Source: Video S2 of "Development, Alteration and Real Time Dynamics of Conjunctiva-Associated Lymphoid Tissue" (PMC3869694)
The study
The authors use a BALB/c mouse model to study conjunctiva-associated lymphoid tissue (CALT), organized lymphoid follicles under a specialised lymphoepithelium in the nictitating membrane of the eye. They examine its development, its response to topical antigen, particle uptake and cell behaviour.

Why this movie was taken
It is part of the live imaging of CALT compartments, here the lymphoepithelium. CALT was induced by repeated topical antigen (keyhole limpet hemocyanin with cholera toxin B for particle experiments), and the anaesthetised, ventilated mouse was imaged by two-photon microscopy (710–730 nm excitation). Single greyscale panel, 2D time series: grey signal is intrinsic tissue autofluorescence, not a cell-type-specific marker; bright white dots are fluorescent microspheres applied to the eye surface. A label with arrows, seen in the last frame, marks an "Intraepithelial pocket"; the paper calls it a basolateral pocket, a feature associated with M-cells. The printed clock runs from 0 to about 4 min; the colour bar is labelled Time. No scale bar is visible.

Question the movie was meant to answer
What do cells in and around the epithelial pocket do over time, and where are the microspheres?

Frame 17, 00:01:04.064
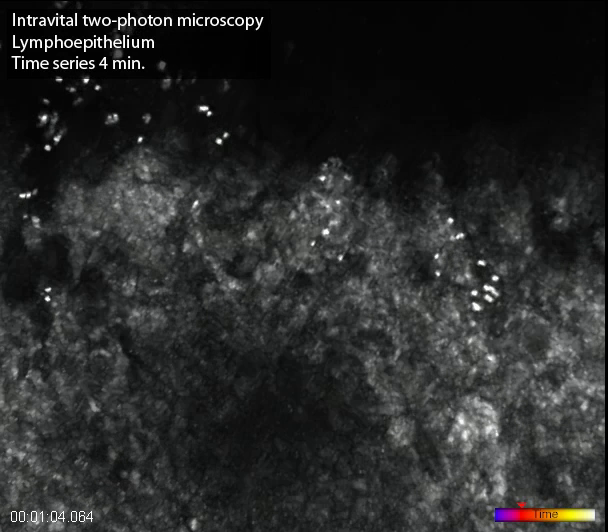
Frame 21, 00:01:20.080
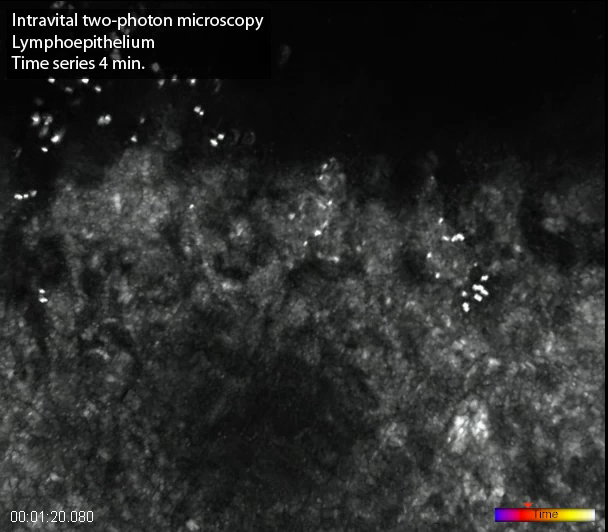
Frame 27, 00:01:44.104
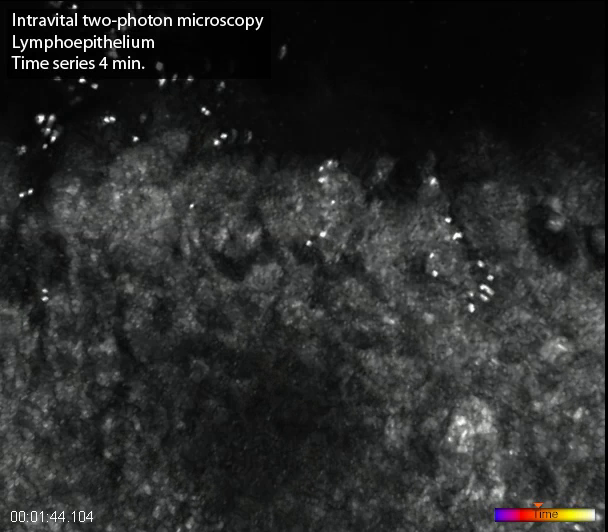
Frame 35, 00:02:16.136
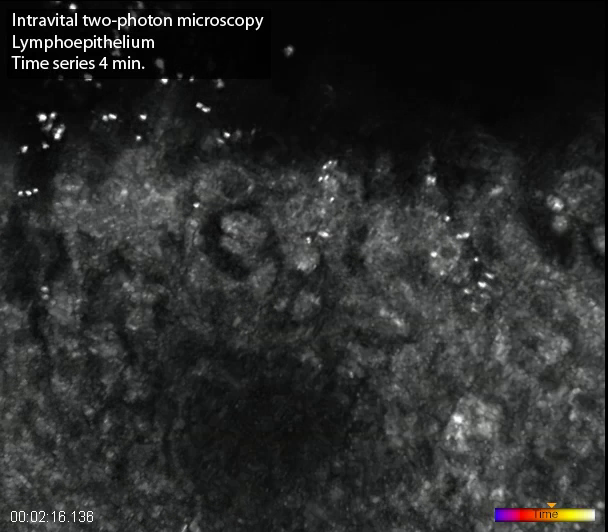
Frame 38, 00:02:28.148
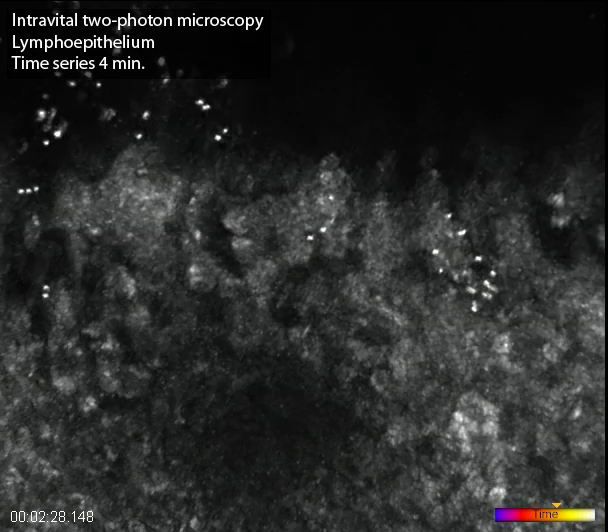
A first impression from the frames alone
The bead-lined lobe could be a cell in a second pocket that already holds microspheres. Seen: the lobe looks like a rounded cell with a dark centre around 00:02:16–00:02:24. Beads sit around its margin. A dark space lies on the deep-cluster side, and another appears on the opposite side, clear near 00:02:44. A round body partly ringed by a dark gap resembles the labelled pocket, but here beads border the gap. Established: in gut, M-cell pockets enclose leukocytes and receive particles. Inference: this may be a loaded pocket, a phagocyte with peripheral beads, or a cell bordered by bead-filled clefts open to the surface. The notes favour a cleft and do not consider a second pocket here.

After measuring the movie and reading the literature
Beads around a still patch of eye-surface epithelium
One rounded, bead-bordered patch of mouse eye-surface epithelium stays still for four minutes, unlike the labelled pocket of moving cells beside it, so a second bead-filled pocket is not supported, though whether its dark borders open to the tear side cannot be told.

Is a rounded, bead-bordered lobe beside the labelled pocket a second epithelial pocket already holding microspheres? The decisive tests cannot be run here. There is one optical plane, no M-cell or leukocyte marker and no tracer for surface fluid. What follows concerns one lobe in one four-minute record, which the file plays three times.

The lobe is real. With frames aligned on the beads, a bright body about 40 px wide stays in place. Dark spaces lie on its two sides in 35 of 35 frames, and earlier too, so neither appears late. Of 13 beads around it, 10 sit in surroundings dimmer than the epithelial median, but only 4 in clearly dark ones, and 3 sit in bright surroundings at or on its margin.

Two features that suggested a pocket are weak. The dark centre is clear only at 02:16. The gap is about half a ring, with the lobe joined to bright epithelium at upper left. That is more gap than a typical epithelial spot has, but one random bright spot in ten has as much.

The labelled pocket gives a positive control for moving contents. Over 80 s, 7 of its 9 sub-windows changed more than 95% of 40 other epithelial windows did. In the lobe, 9 of 9 sub-windows kept their pattern. The windows overlap, and the lobe's frame-to-frame similarity starts lower, so slow movement or a featureless still cell could be missed. A few other epithelial sites also changed in a wider grid. So the lobe lacks the moving cells that the authors describe; that is all this test shows.

I first thought the beads followed a seam open to the tear side. The surface notch above the seam fits that, but the added tests do not. The bead cluster has a worse dark route to the surface than 17 of 18 comparable dark spots, and only 4 of 13 beads lie near that route, little more than chance. The spaces may be open folds or closed gaps between cells; the movie cannot say. A stationary phagocyte also remains possible.

The paper states that beads lie onto and within the epithelium and describes one pocket. Figures 6 and 7 and Figure S1 do not show this lobe. The other movies cannot test it. The nearest independent work, in mouse tear-duct tissue, identifies particle-loaded M cells with markers in fixed tissue.

Verdict: lobe and beads seen; second pocket not supported, though a still one is not excluded (about 10%). Interest is low.

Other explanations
1) Second M-cell-type pocket holding beads, about 10%. For: dark spaces on two sides in 35 of 35 frames; half-ring gap above the null median; the in-plane path tests do not show openness. Against: 9 of 9 lobe sub-windows static while 7 of 9 pocket sub-windows change; ring not closed. A pocket with a still cell is not excluded.
2) Phagocyte with peripheral beads, about 10%. For: 3 of 13 beads sit in bright surroundings at or on the lobe margin. Against: the other 10 have dimmer surroundings; no movement seen. A stationary phagocyte is not excluded.
3) Open seam against closed intercellular space: not separable here. For open: surface notch above the seam. For closed: 17 of 18 null spots have an easier path, and the seam is bridged near y 234.
4) Dark centre at 02:16 as nucleus, focus or speckle: compatible with all of these. Focus does change: bead peaks drop from about 180 to 131 at the end.

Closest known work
PMC3869694 (source, opened): same movie; beads onto and within epithelium, one labelled pocket with rotating cells; this lobe is not described.
Nearest independent paper, PMC8645900 (opened, passages): mouse tear-duct lymphoid tissue; GP2+ Tnfaip2+ M cells in stratified epithelium take up 200 nm eye-drop particles, and extra nuclei are proposed to be pocket lymphocytes. Same: ocular mucosa, particles, M-cell pockets. Differs: markers, fixed tissue, different site; no live bead-bordered lobe. What is left as new here is only a description of one static lobe with beads at its border, which is not evidence of a new process.
PMC7589149 (opened, passages): soluble ovalbumin enters CALT; no pocket-level particle location.
PMC3954581 and PMC10721269: search abstracts only; uptake of microparticles in Peyer's patches and goblet-cell antigen passages in conjunctiva.

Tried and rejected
My first reading, that the beads follow a seam open to the surface, is withdrawn as a main claim: 17 of 18 depth-matched dark spots had a cheaper path, and 4 of 13 beads lie near the path (31% v 22% random). In-plane bottleneck test: inconsistent between time windows and similar for the labelled pocket. First texture test with beads clipped replaced by bead-masked versions. In the whole-image grid some other windows also changed (0.69-0.73 at a few epithelial sites, lower in places below), so low similarity is not unique to pockets. Deep-cluster correlation is unreliable, with few unmasked pixels. First pocket ring profile was centred in the gap and redone. Bead windows in a check overlap, so c2 and c3 can pick the same bead.

